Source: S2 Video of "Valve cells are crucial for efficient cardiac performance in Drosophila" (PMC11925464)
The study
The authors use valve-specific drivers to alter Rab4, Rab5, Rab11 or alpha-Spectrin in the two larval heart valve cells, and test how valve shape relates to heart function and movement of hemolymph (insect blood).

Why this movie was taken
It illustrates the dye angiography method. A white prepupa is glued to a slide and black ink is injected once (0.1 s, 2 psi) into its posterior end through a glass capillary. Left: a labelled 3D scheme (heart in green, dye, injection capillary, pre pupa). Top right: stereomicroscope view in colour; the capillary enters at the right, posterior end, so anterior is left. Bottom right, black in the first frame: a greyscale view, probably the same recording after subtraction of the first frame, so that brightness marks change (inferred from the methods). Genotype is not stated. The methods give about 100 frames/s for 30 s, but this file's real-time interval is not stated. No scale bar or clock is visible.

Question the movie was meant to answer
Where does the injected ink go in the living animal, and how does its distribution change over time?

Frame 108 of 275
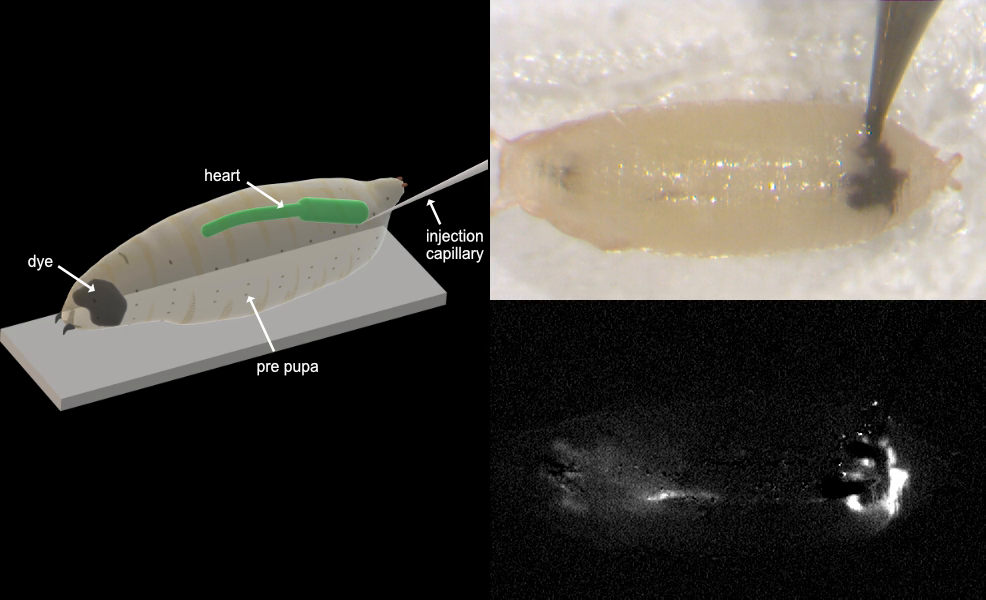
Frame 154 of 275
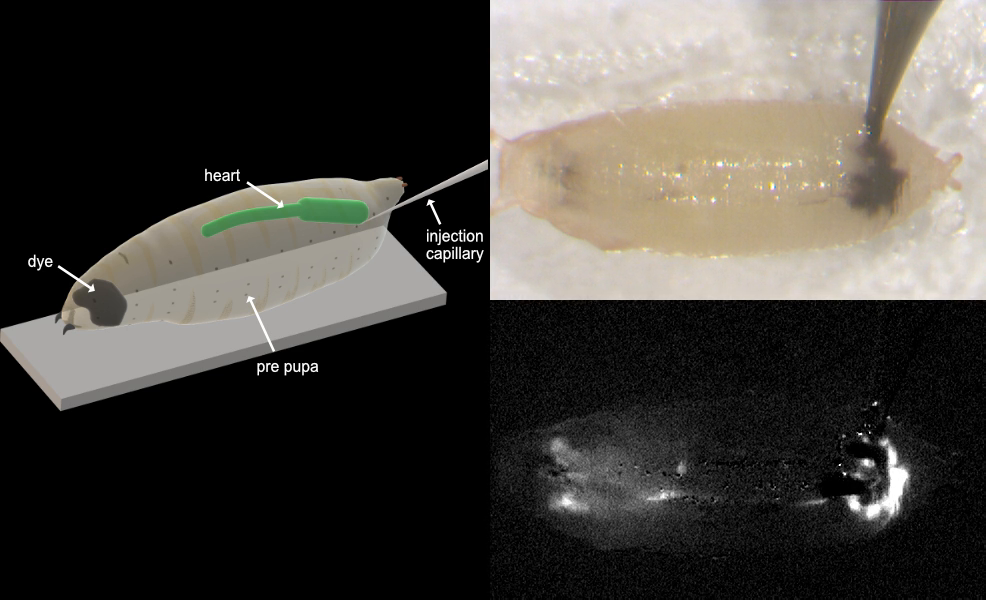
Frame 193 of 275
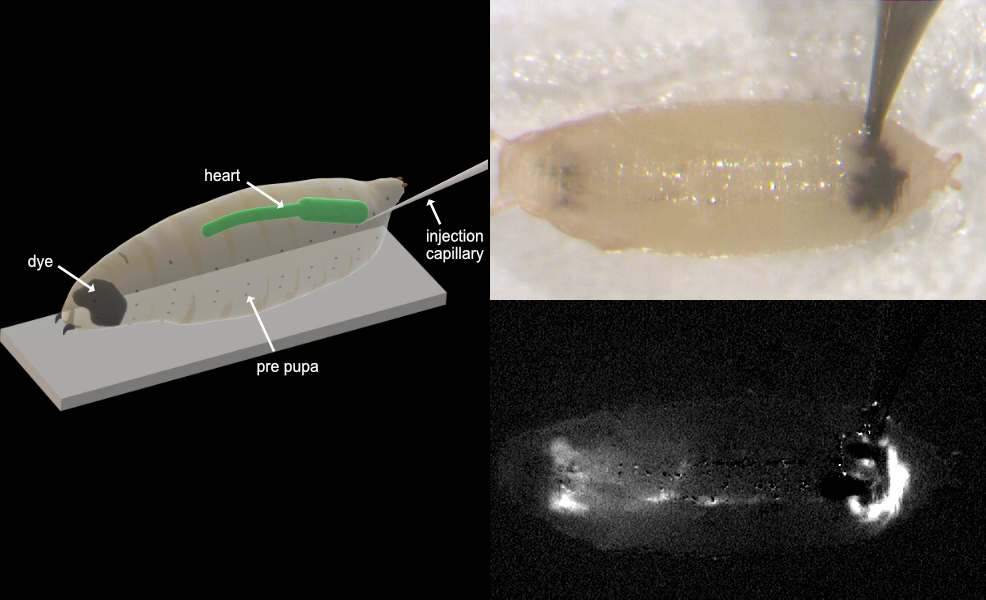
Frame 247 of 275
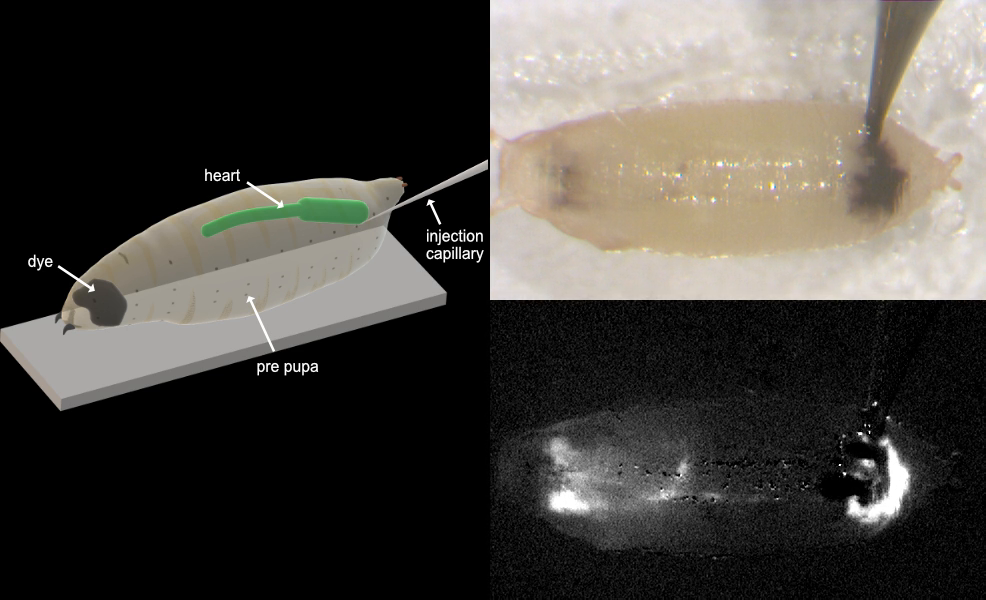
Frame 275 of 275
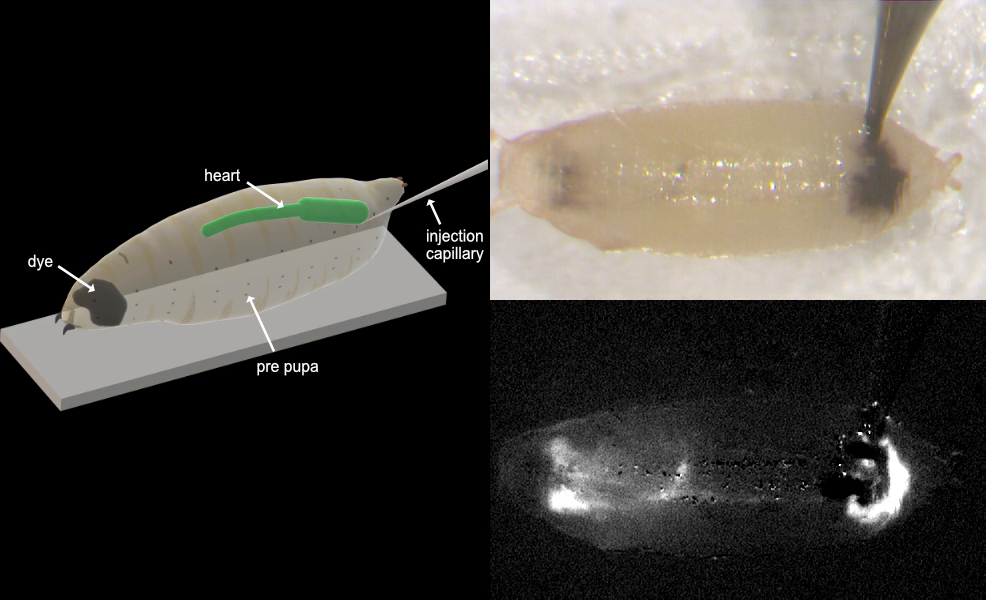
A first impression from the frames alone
Filling streaks repeatedly end at a similar point, a possible functional trace of the heart-aorta boundary. Seen: the streak growing from the pool has nearly the same forward limit in frames 87, 157 and 212, while stalled boluses occupy a separate segment farther forward (frames 94, 108, 118, 141). Late, faint ink also sits just behind that limit (frames 235 and 267). Known: two valve cells mark the junction of heart chamber and aorta. Inference: ink may fill the chamber up to a closed valve and then cross it quickly. If so, ink alone could locate the valve and report its opening. The sampled frames are few, so a coincidence of phase is possible.

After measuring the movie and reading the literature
Ink slows briefly mid-body, probably not at valve
In one living fly prepupa, injected ink slowed by under one video frame at mid-body in 11 of 16 measured heartbeats, but it never made a sustained stop there, and the place lies well ahead of where the heart valve is expected.

The tests that would decide this could not be run: no valve label, no valve-defective ink movie and no second ink movie are available. The one decisive test that could be run, for a sustained shared pause, went against the claim.

The first reader saw ink streaks end at a similar place in frames 87, 157 and 212 and proposed that ink fills the heart chamber up to a closed valve, then crosses quickly. I followed the front through every frame.

In the named frames the front lies at x = 242, 249 and 263, and one frame later at 232-238. They are snapshots of a moving front. A planted two-frame pause would have been obvious; 0 of 16 beats show one.

A weaker form survives. Crossing 256->224 takes a median 2.09 frames, against 1.37 in control stretches. The delay exceeds half a frame in 11 of 16 beats and is absent in 5 (p = 0.003). A hold of about one frame in most beats is therefore not excluded. The front next covers 228->212 in only 0.28 frame, as the first reader's idea would predict. I had first put the effect down to dim tissue and coarse sampling, but simulated steady fronts with the measured brightness, blur or static blocks gave 0 of 16 delayed beats. That label was wrong. Still, similar or smaller delays occur at 204-212, 276 and 300, the delay comes in roughly one-frame units, and delayed compression updates were not modelled.

The separate forward segment is real: the rear of the resting bolus sits at 232-240 in 14 of 16 beats. The late ink is mixed: frame 235 is transit, while frames 267-275 show one last bolus lingering behind the point.

Is the point the valve? Probably not. It lies at about half of body length. In the S1 Video inset the imaged heart begins at about 0.69, with the labelled valve near 0.73 (eye estimates from another larva). The visible track forward of mid-body is more likely aorta, where Fig 3B-C shows resting ink in a second animal. Fig 5 reports highest particle speed at the valve. This is inference from position, not a labelled test.

The source already reads valve opening from ink (Fig 3A, D-I), so that idea is not new. I found no report of the small mid-body delay, though earlier papers on the assay were not opened. It rests on one animal, and its cause is unknown. The original 100 frames/s recording would show quickly whether it is real.

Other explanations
1. Heart-aorta valve at the delay (first reader), about 8%. For: delay then fast crossing, and a rear edge of resting ink at the same place in 14 of 16 beats. Against: the location. The delay is at about 0.46-0.54 of body length from the front. In the S1 Video inset the imaged heart box spans about 0.69-0.88 of the larva, and the labelled valve lies about a quarter of the way into it, near 0.73 (estimated by eye; a different larva, and prepupae shorten). Also, particles are fastest at the valve in Fig 5.

2. File processing or one-frame sampling, about 30%. For: one-frame quantum, block edge at 230. Against: grey heart rows do not follow the 16-px grid, and the static block simulation fails to give the delay.

3. Segment-by-segment relay of contraction, giving several small steps: compatible with steps near 204, 228, 276 and 300; cannot be separated at this frame interval.

4. Brightness dips alone: tested, rejected as sufficient (0 of 16).

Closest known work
Nearest: PMC11925464 (source, opened). Same assay and probably the same animal; reports valve opening from ink, resting dye bulk in the aorta, and aortic velocity. What is left as new is only the small mid-body delay (11 of 16 beats, one animal) and its match to the rear edge of the resting ink.

PMC13156796 (opened): valve at a constant position between aorta and ventricle, 38 cardiomyocytes forming the ventricle. Anatomy, no ink front.

PMC2672055 (opened): grasshopper heart microbubbles; pulsatile, location-dependent flow with no observable movement for roughly half the time, not bolus-like. Different species; no fixed slowing point found in the passages read.

PMC9338278 (opened): matched only for heart-function methods.

Choma 2011 and Drechsler 2013, the assay's earlier papers named in the rebuttal, were not opened and could contain similar traces.

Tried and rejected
My first report called this an artefact of sparse frames and dim stretches. Simulation of those optics gave 0 of 16 delayed beats against 11 of 16 real, so that label is withdrawn. An early arrival-time script and planted-pause control were contaminated forward of x about 216 by the previous bolus; a check corrects this. A rescaled 24-px codec grid was not found. Reading body segments from the cuticle failed. Nine searches found no report of an ink-front stop at the insect heart valve (a check targeted earlier dye-angiography work and did not return it).

